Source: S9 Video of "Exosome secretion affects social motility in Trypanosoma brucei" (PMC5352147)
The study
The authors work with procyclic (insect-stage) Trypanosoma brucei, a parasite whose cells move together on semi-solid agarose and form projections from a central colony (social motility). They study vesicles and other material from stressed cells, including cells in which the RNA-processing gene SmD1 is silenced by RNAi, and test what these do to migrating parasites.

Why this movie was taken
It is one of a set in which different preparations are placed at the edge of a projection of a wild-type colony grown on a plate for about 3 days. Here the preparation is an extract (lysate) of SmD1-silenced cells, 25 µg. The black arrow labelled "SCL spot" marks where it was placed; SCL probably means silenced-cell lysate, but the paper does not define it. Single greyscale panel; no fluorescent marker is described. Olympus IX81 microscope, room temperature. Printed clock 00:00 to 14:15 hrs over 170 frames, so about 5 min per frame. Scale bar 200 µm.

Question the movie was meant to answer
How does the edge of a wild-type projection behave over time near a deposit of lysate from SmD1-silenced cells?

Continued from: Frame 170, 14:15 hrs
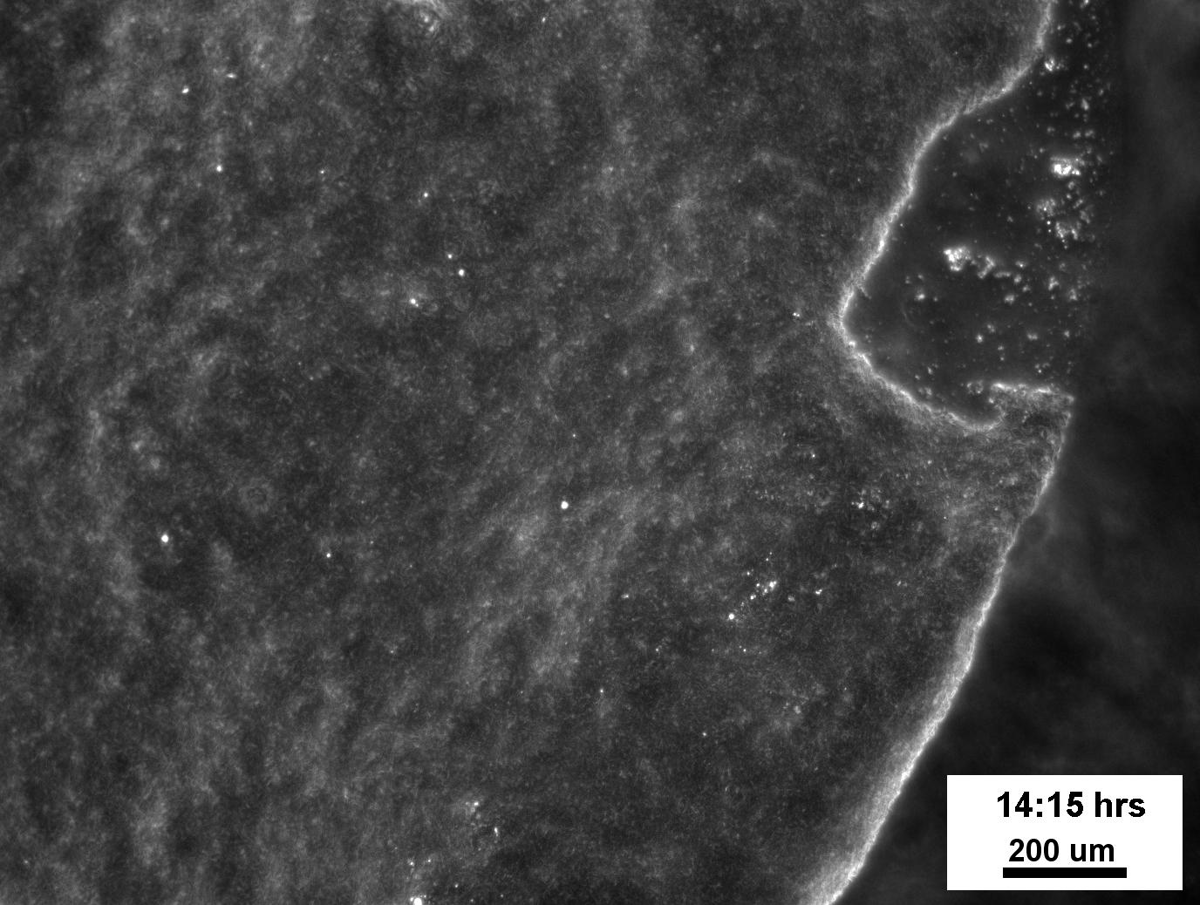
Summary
Procyclic trypanosomes spread over agarose as a crowded community in a thin fluid film. Swimming cells supply the front, while film wetting and surface tension shape it. At 00:00 the wild-type projection already touches the lysate. It advances at about 1-2.5 µm per minute until 05:08, first lobing (02:57) and then filling its notches (by 05:03). Within the debris fringe it accelerates to over 3 µm per minute (05:08-05:54), and it overruns the large clumps from 06:09 to 07:15, often in abrupt steps and locally at 4 µm per minute or more, probably as film wicks between particles and cells refill behind. By 08:05 the cells reach the drop's old border at the tip, where advance falls below 0.5 µm per minute from about 09:16. Elsewhere they keep spreading, along the border and from the flanks, leaving only a shrinking lysate pocket at 14:15. Streaks that rearrange from frame to frame over fixed specks, on overrun lysate as on older ground, suggest that cells behind the front stay motile throughout.

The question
The projection's edge advances into, over and across the lysate, without measurable retreat at any stretch or time. The movie answers this clearly for visible behaviour: compare 00:00 with 03:47 (advance), 05:54 with 09:16 (dense clumps overrun), and 14:15 (most of the deposit covered). Companion movies show what the alternatives look like. A wild-type tip with no deposit advances at about 1.5 µm per minute, its sides barely moving. Facing intact exosomes, reported by other work as repellents shed by SmD1-depleted cells (PMC8807625), a wild-type front spreads for two to three hours and then withdraws by roughly 150 µm; nothing like this happens here. Slowing occurs where the lysate ends, so repulsion by it is an unlikely cause. The movie answers only partly what the lysate does. Without buffer or wild-type-lysate deposits, it cannot show whether lysate speeds spreading, attracts cells or weakly slows them. It also cannot exclude a repellent that is too dilute, degraded or masked in whole lysate.

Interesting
1. The front nearly stops at the drop's old border. A pinned fluid edge or a surface step is likely; cells preferring lysate-conditioned ground is possible. Moderate confidence. At the far edge of a heat-damaged exosome deposit in a companion movie the front also slows, but only to about 0.9 µm per minute, so the kind of edge seems to matter. Dried buffer drops, surface profiling and added surfactant would separate these.

2. The front jumps through dense debris, losing and then regaining its rim. This probably means film wicks first and cells refill it; chemotaxis could contribute. Moderate confidence: cells also rush about 400 µm in 40 minutes across the heat-damaged exosome deposit, so fast crossing is not special to lysate, and in places lysate just ahead of the rim dims before the cells arrive, as if wetted first. Fluorescent cells and a fluid dye, with inert beads replacing lysate, would show which moves first.

3. Overrun clumps fade to a few granules (between 05:54 and 09:16), and those granules stay where they were in the intact clump. Wetting that lowers the contrast of dried material, dissolution, digestion by secreted enzymes, or covering cells could each explain this; cells strewing fragments about is unlikely. Moderate confidence that the grains stay put, low confidence in the cause. Labelled lysate wetted by medium alone, by motile cells or by flagellar-motility-deficient cells, with or without protease inhibitors, would test this.

